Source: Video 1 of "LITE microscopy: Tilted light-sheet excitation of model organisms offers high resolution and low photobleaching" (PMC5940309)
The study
The authors build LITE, in which a tilted laser light sheet enters from the side and illuminates the focal plane of a high-NA objective, and test it against conventional epi-illumination through the objective.

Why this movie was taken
It belongs to the photobleaching tests. Early (1- to 4-cell) C. elegans embryos express a GFP-tagged histone marking nuclei (called H2B in the text; the listed strain, LP148, carries his-72::gfp). Embryos were in M9 plus 2 mM sodium azide, which blocks ATP synthesis, to stop active processes. One nucleus per panel: left, orange border, epi-illumination (arc lamp); right, blue border, LITE (laser). The matching figure shows P1 nuclei, probably the same ones. Grey is GFP. In that figure, images are maximal projections of z-stacks (20 µm range, 0.5 µm steps, 100 ms per plane, no delay), scaled to each nucleus's first image. Printed clock in min:s, about 17 min in all; the counter gives cumulative exposures (41 to 8651). Scale bar 2 µm.

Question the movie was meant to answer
How do nuclear GFP signal and contrast against background behave during continuous imaging under each illumination?

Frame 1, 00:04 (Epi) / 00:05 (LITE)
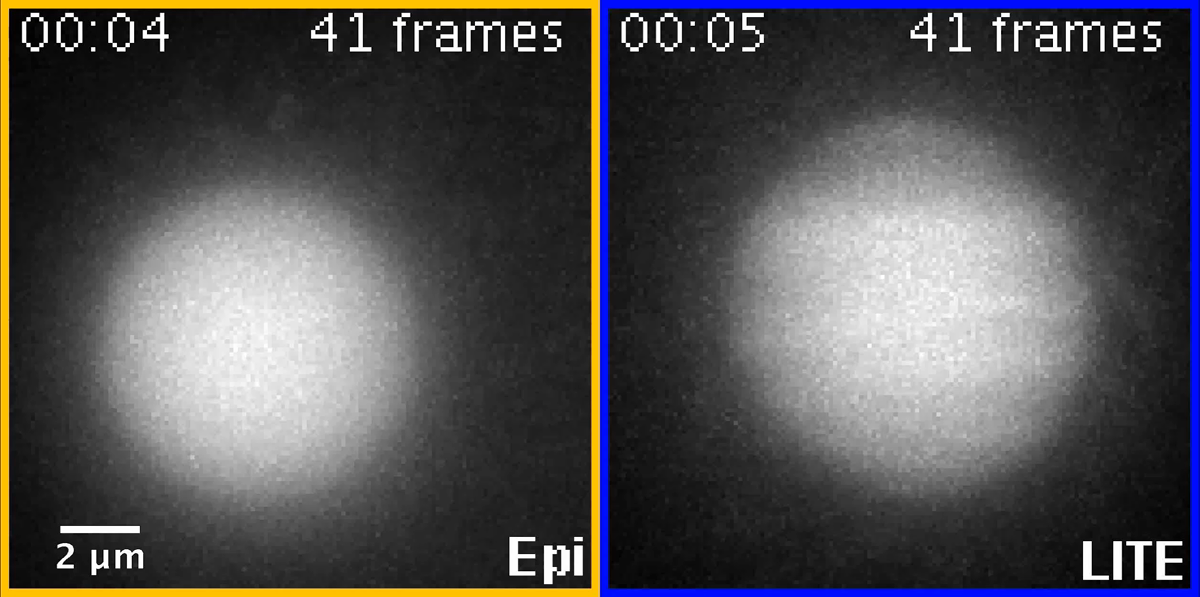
The system is a nucleus in an early C. elegans embryo, probably that of P1, the posterior germline blastomere of the two-cell stage. DNA wraps around histones inside the nuclear envelope, and HIS-72::GFP (HIS-72 is an H3.3 variant, although the text says H2B) reports chromatin plus any unincorporated nuclear histone. Early embryos normally cycle rapidly on maternal supplies, importing histones, replicating DNA and condensing chromosomes. Azide blocks respiration, so ATP depletion should stall cell-cycle progression, translation and Ran-driven import. With little resupply, later dimming should mainly report light-driven destruction of the GFP chromophore, which the experiment compares under epi and LITE illumination.

At this point, after one z-stack of 41 exposures, both nuclei are still richly labelled. Each is rounded, about 7.5–8 µm across under epi and 8–9 µm under LITE, and filled with GFP without resolved chromosomes, which suits decondensed, interphase-like chromatin in an intact nucleus, though projection and blur could hide fine threads. The surrounding cytoplasm is much dimmer, so tagged histone is concentrated in the nucleus; the faint haze may combine a soluble cytoplasmic pool, autofluorescence and out-of-focus light. The LITE nucleus has a brighter central band, probably uneven sheet illumination rather than chromatin organisation. Because each panel is probably scaled to its own start, brightness cannot compare histone amounts between nuclei.

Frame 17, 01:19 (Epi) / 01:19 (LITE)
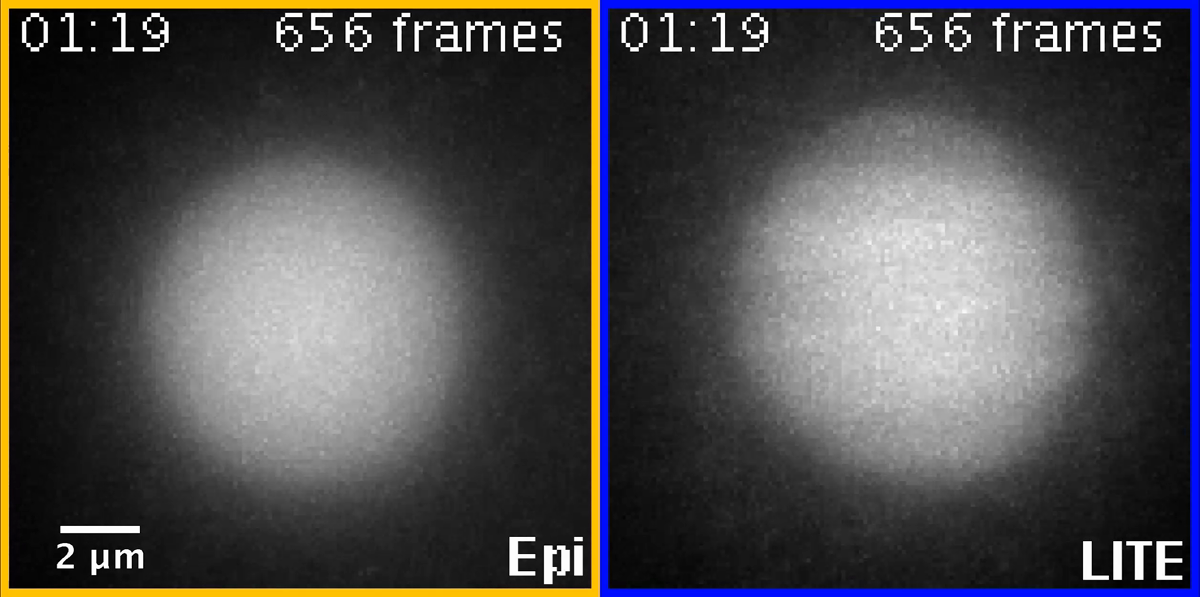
The epi-lit nucleus is losing working GFP chromophores, probably without losing its histones. HIS-72::GFP dims steadily and across the whole nucleus, while the nucleus stays round and the same size and the surrounding cytoplasm does not brighten, which argues against leakage or envelope breakdown. Each excitation carries a small chance of permanently damaging the chromophore, and epi light passes through the nucleus's full depth during every plane of a stack. Stalled import and translation would leave little fresh protein to replace the loss.

The LITE nucleus dims only slightly over the same 656 exposures, consistent with a sheet that spares chromatin outside its thickness, although the delivered light doses cannot be judged here.

Neither nucleus resolves chromosomes, as expected if azide has stalled the cycle, though 75 seconds is too short to prove arrest. The epi nucleus also shifts gradually by about 1.5 µm; embryo or stage drift is likely, but residual movement within the cell cannot be excluded.

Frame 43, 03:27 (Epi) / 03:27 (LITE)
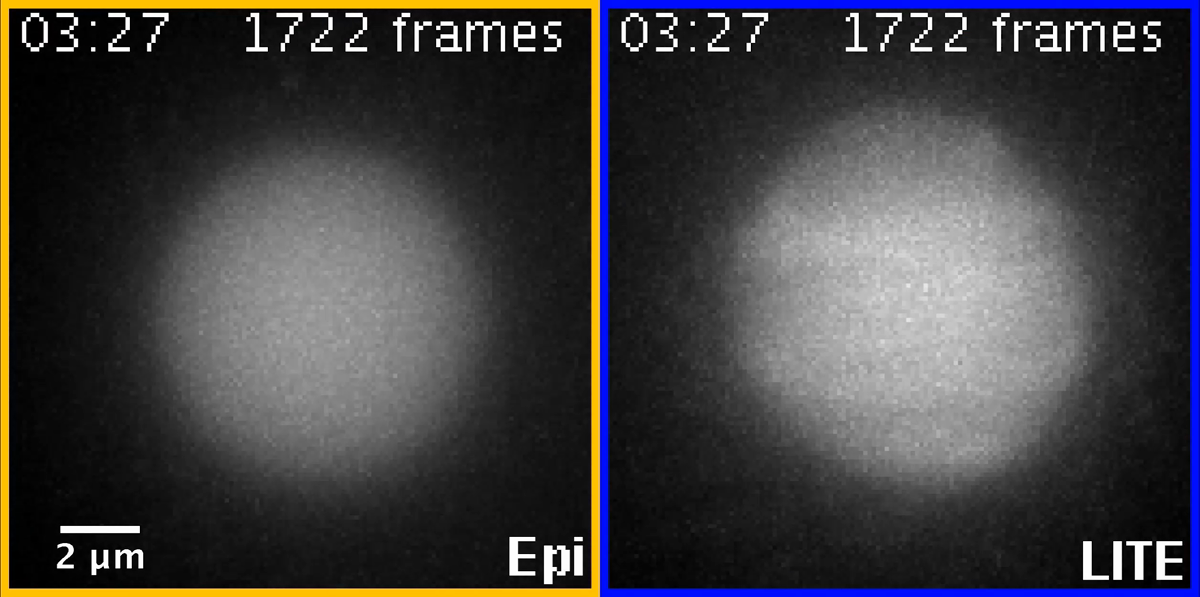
The epi-lit nucleus keeps losing fluorescent chromophores faster than it can replace them. Its HIS-72::GFP signal falls by about another quarter, smoothly rather than in a step, while the nucleus stays round and the same size. The haze in the surrounding cytoplasm dims too, which further weakens the case for histone leaking out. Chromatin-bound histones generally exchange slowly, but the even loss says nothing about their mobility here: epi light reaches the whole nucleus, so bound and free GFP would fade together.

The LITE nucleus dims by only about a tenth over the same exposures and still stands out clearly from its cytoplasm. The bands across it shift from stack to stack, as uneven sheet illumination would. Its outline behaves differently: from about 03:00 a slight indentation and a faintly histone-rich bulge on another stretch of rim keep their places while the bands move, so some of this edge relief may belong to the nucleus or its chromatin. It is still too faint to call compaction.

Neither nucleus shows resolved chromosomes or loses its boundary by three and a half minutes. This fits an azide-stalled cycle, but an untreated interphase could also last this long. The epi nucleus shifts only about another 0.4 µm, more slowly than before, which favours settling drift over active transport.

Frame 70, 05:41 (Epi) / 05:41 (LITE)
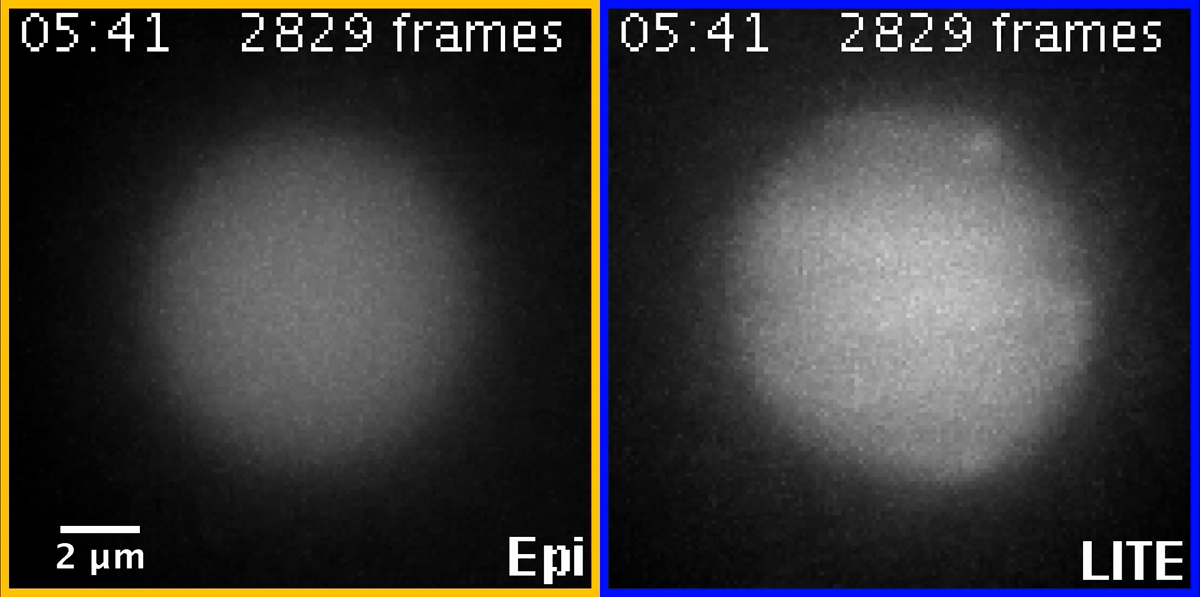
The epi-lit nucleus keeps losing GFP chromophores with no sign of recovery. HIS-72::GFP falls by about another quarter, evenly across a nucleus of unchanged size. The haze around it fades at least as fast, so the gap between nucleus and cytoplasm narrows in absolute terms but the nucleus still stands out in proportion. This still fits bleaching without effective resupply.

The LITE nucleus again dims only slightly, but its edge now shows structure. A small histone-rich spot emerges beside the rim indentation at about 03:42–03:57 and stays in place, strengthening while the nucleus around it dims. A bulge farther along the same side becomes clear by about 04:30 and persists, with a brief bright point near 05:16. Chromatin may be compacting against the envelope: in other work, *C. elegans* embryos deprived of oxygen for 30 minutes contain condensed interphase chromatin and prophase chromosomes docked at the nuclear membrane (PMC1343549). Slight drift into better illumination could also reveal pre-existing foci.

Blur could hide similar foci in the epi nucleus. Neither nucleus shows resolved chromosomes or envelope breakdown.

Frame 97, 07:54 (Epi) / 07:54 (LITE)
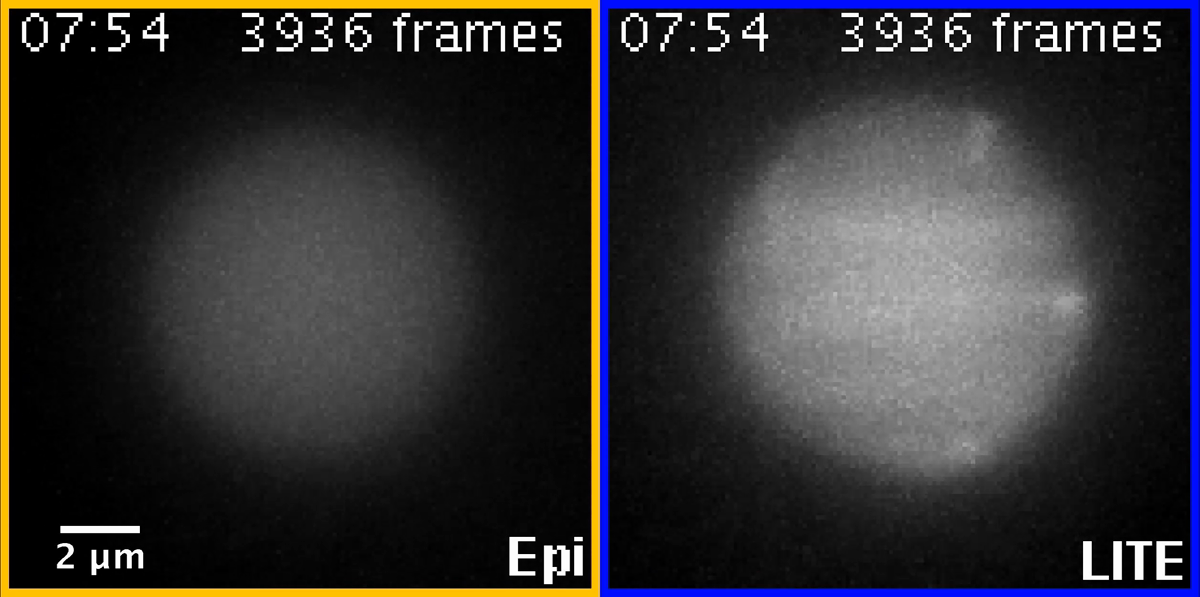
In the LITE nucleus, histone-rich chromatin is becoming distinct at several places along the envelope, probably by compacting there. The first HIS-72::GFP spot stays in place and lengthens into a short inward streak by 07:54. The bulge farther along the rim acquires its own spot from about 06:45, clearest at the end, and a fainter third emerges from about 07:34. Light-sheet bands may exaggerate the second spot, but the first lies in a dim zone, so banding alone does not explain it. In other cells, ATP loss frees Mg²⁺ and polyamines that compact chromatin, which could happen here. Slow refocusing remains possible, and projection would hide foci deeper inside. Much of the signal is still diffuse, perhaps unincorporated histone or blurred chromatin.

The epi nucleus loses very roughly another fifth to quarter of its signal, evenly and without recovery, while LITE dims only slightly. Both boundaries persist, arguing against progress through mitosis.

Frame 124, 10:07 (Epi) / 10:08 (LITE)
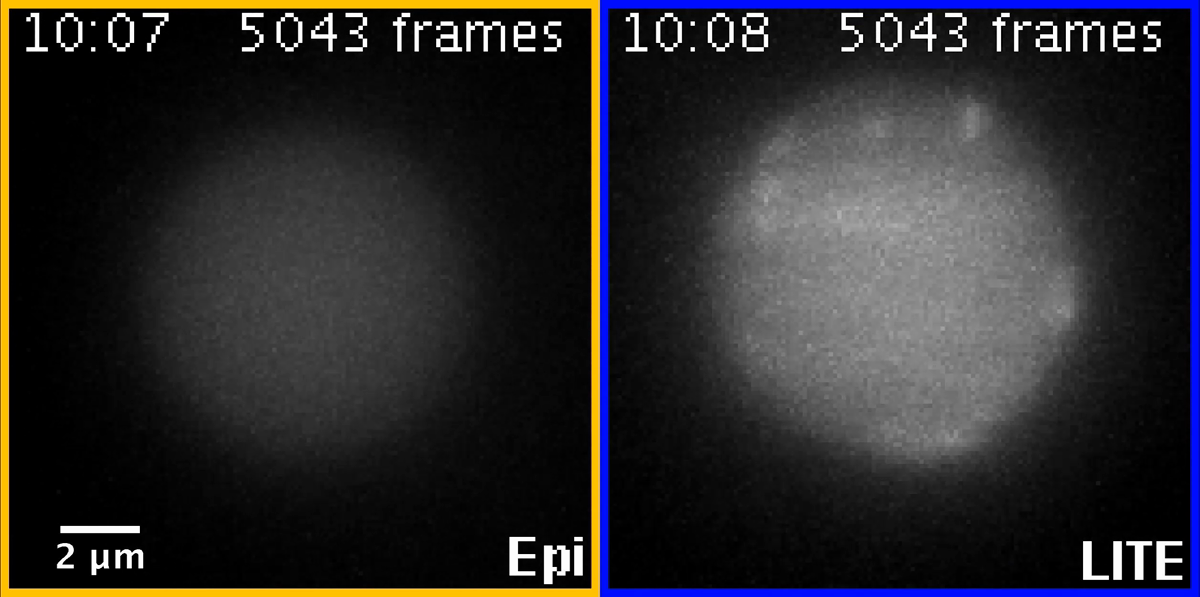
Chromatin in the LITE nucleus is probably still compacting against the envelope, now on more than one side. A histone-rich patch shows briefly at about 08:14–08:24 on the side opposite the second spot, fades, and returns more lastingly from about 09:03. A faint focus near the first spot comes and goes from about 08:06 and is clearer by 08:53. The first spot persists. The second broadens into a patch hugging the rim as the light band through it fades, so it now looks more like real chromatin than banding. The third has merged into a diffuse arc. Foci on opposite sides make a one-sided lighting artefact less likely, and because each image projects a stack 20 µm deep, a simple change of focal height should not create them, though a shift relative to the light sheet could contribute. In oxygen-deprived embryos, chromatin condenses in interphase nuclei within 30 minutes, while docking at the membrane at that time was described for prophase chromosomes and for interphase chromatin only after longer exposure (PMC1343549). Interphase compaction and a stalled early prophase therefore both remain possible here.

The epi nucleus loses about another fifth of its HIS-72::GFP fluorescence, evenly, while LITE dims modestly. Both nuclei keep their size and boundary. An untreated P1 cycle lasts very roughly 15–20 minutes, so ten minutes without mitotic entry strengthens the case for arrest without proving it.

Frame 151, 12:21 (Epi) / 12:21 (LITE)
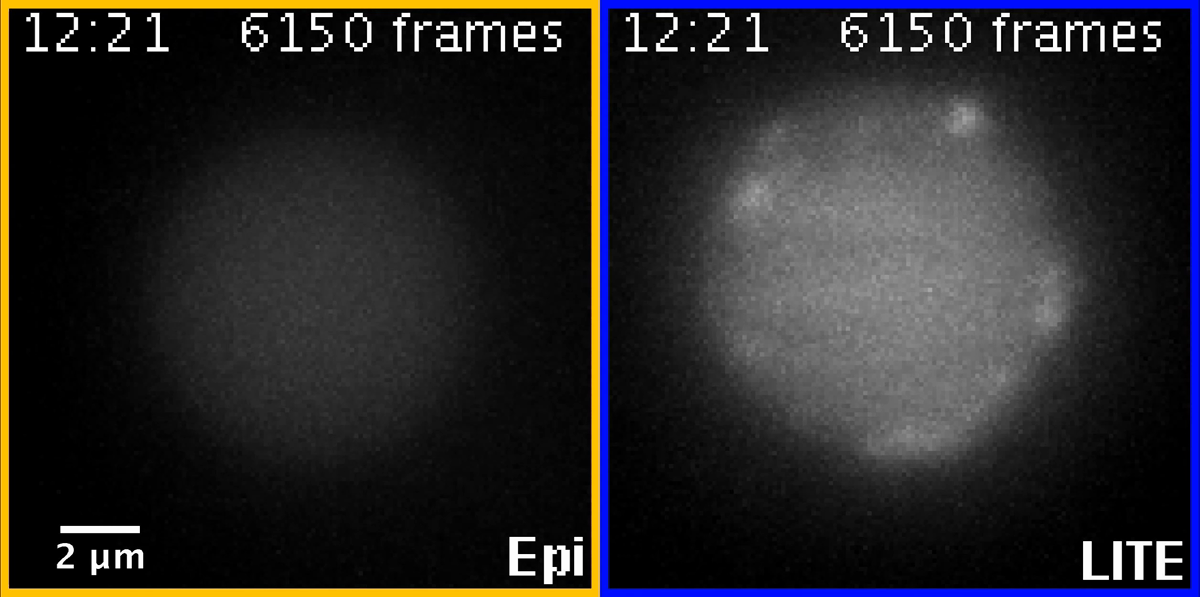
In the LITE nucleus, chromatin at the envelope is probably still compacting, mostly within foci already present. The patch opposite the second spot draws together from a diffuse streak at 10:32 into a compact focus by about 11:37–12:01. It brightens while the nucleus as a whole dims and while the light band beside it fades, so neither bleaching of the diffuse histone pool nor banding readily explains it. The first spot does the same more sharply, becoming bright and round by about 10:52 and standing about 40% higher above its surroundings by 12:21 than at 10:08. Local gain of histone-rich chromatin fits best, though movement into better illumination remains possible.

The second spot persists at the rim, and the arc sharpens around 10:52–11:37, then softens. The faint focus near the first flickers out around 10:52 but is visible again at 11:56–12:16, so it looks unsteady rather than lost. Two weak features join late: a faint focus on the rim between the opposite patch and the arc from about 12:06, and a faint speck between the second spot and the arc by 12:21.

The epi nucleus loses about another fifth of its HIS-72::GFP fluorescence, evenly and without recovery; LITE dims modestly but keeps strong contrast. Both boundaries persist, and the foci have not become resolved chromosomes, which favours arrest over advancing prophase.

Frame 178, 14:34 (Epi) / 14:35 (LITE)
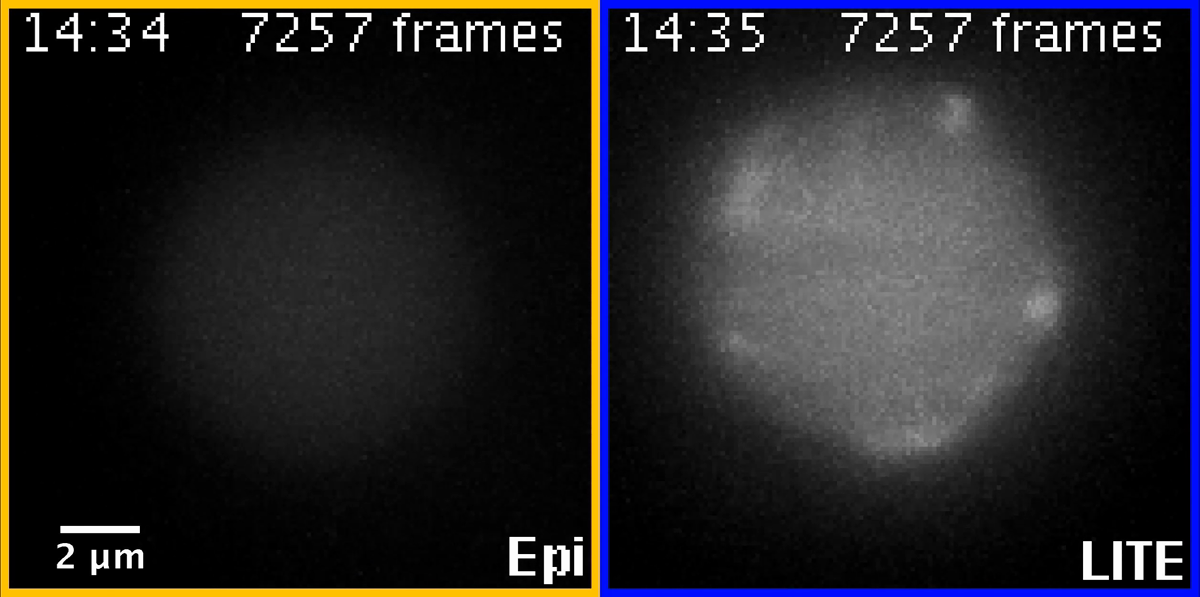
Chromatin at the LITE nucleus's envelope is still reorganising, but not uniformly toward tighter compaction. The faint histone-rich focus on the rim between the opposite patch and the arc strengthens, first as a short inward streak at 12:41–12:51 and then as a compact spot from about 13:20 that holds its place. The second spot changes from an elongated patch to a brighter, compact focus, with some fluctuation, while the nucleus as a whole dims. The first spot does the reverse, losing about a quarter of its contrast with its surroundings, and the opposite patch spreads along the rim by 14:35 after being brighter about 20 s earlier. Gains at some sites and losses at others are not what steady compaction everywhere would give; slight rotation or a shift relative to the light sheet could alternately sharpen and blur such foci. The foci sit near corners of an increasingly angular outline, perhaps because chromatin is anchored there while the envelope between flattens, though blur makes this tentative.

The epi nucleus loses about another quarter of its HIS-72::GFP fluorescence without recovery. The fractional loss is similar to that in earlier intervals, as expected if each exposure destroys a constant fraction of the remaining chromophores and none are replaced. It is now dim but still distinguishable from its cytoplasm; LITE stays clearly contrasted. Neither shows mitotic entry, further favouring arrest.

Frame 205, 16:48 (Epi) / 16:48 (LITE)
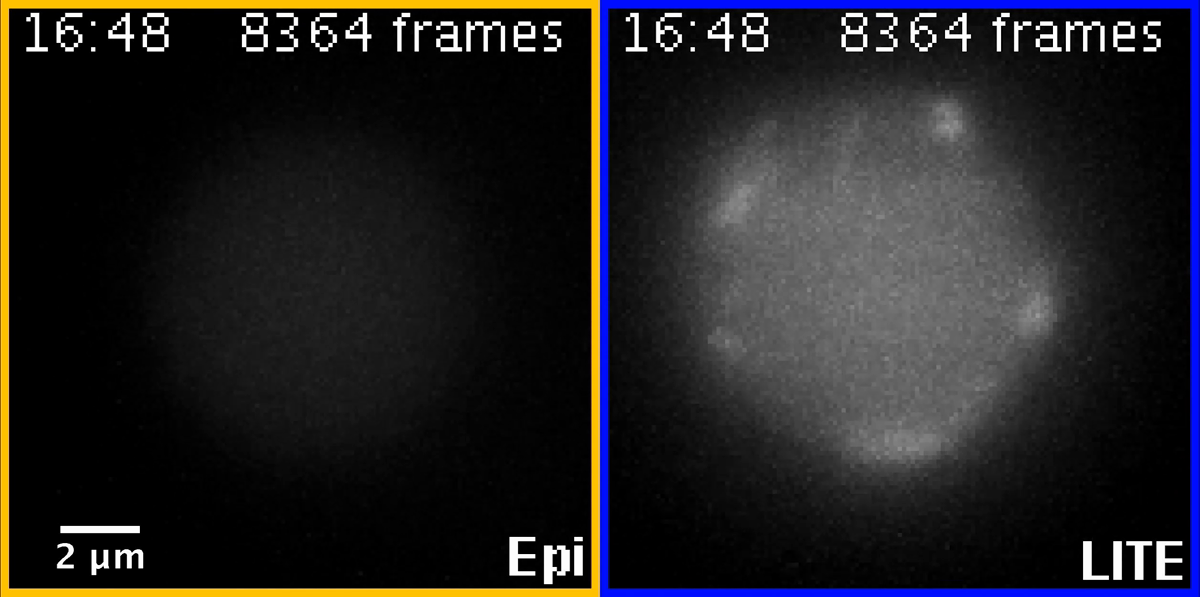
The chromatin at the LITE nucleus's envelope has probably settled into a fixed set of sites: no clear new focus forms, and the five strongest HIS-72::GFP-rich regions are all present at 16:48. Their contrast with the nearby nucleus, which had climbed until about 12 minutes, now fluctuates around a plateau. They shift together by only about 0.2 µm, as expected if the whole nucleus drifts with its chromatin tethered to the rim or held in a shared chromatin network.

Their shapes vary reversibly. The second spot spreads by 15:39, tightens at 16:03, then broadens. The opposite patch tightens by 15:39, then elongates along the rim. The newest focus weakens around 15:49–16:04 and returns in place. Passive jiggling, slight rotation or shifts relative to the light sheet explain such fluctuations better than steady compaction.

The epi nucleus loses about another quarter of its fluorescence, with no visible recovery; LITE dims by roughly a tenth and stays well above its cytoplasm. Nearly 17 minutes without mitotic entry fits azide arrest, although an untreated control would be needed to confirm it.

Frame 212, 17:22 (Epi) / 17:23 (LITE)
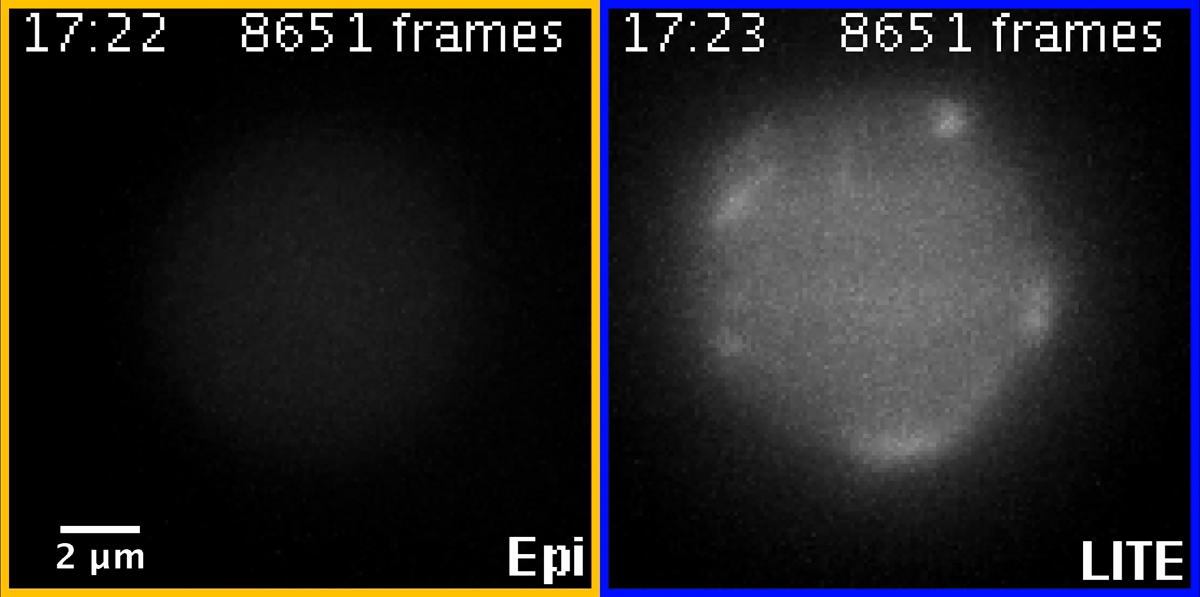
The LITE nucleus appears stalled, with its chromatin held at the same sites along the envelope. The five strongest HIS-72::GFP-rich regions keep their positions and no new one forms. The newest focus weakens at 17:13–17:18 and recovers in place by 17:23, while the patch across from the second spot is compact at 17:13–17:18 and stretched along the rim at 17:23. Swings of this size between stacks have been seen at these sites for several minutes, and over that time neighbouring foci have not strengthened and weakened together. They therefore look like small passive movements or changes in illumination rather than coordinated unpacking and recompaction of chromatin.

The epi nucleus is barely visible and shows no recovery, with only about an eighth of its starting brightness, so few working chromophores probably remain even though the histones themselves may be intact. It therefore cannot show whether its chromatin reorganised too, leaving open whether azide, light exposure or the embryo's cycle stage produced the LITE foci. Neither nucleus visibly entered mitosis, and LITE preserved enough signal to follow its chromatin to the end.

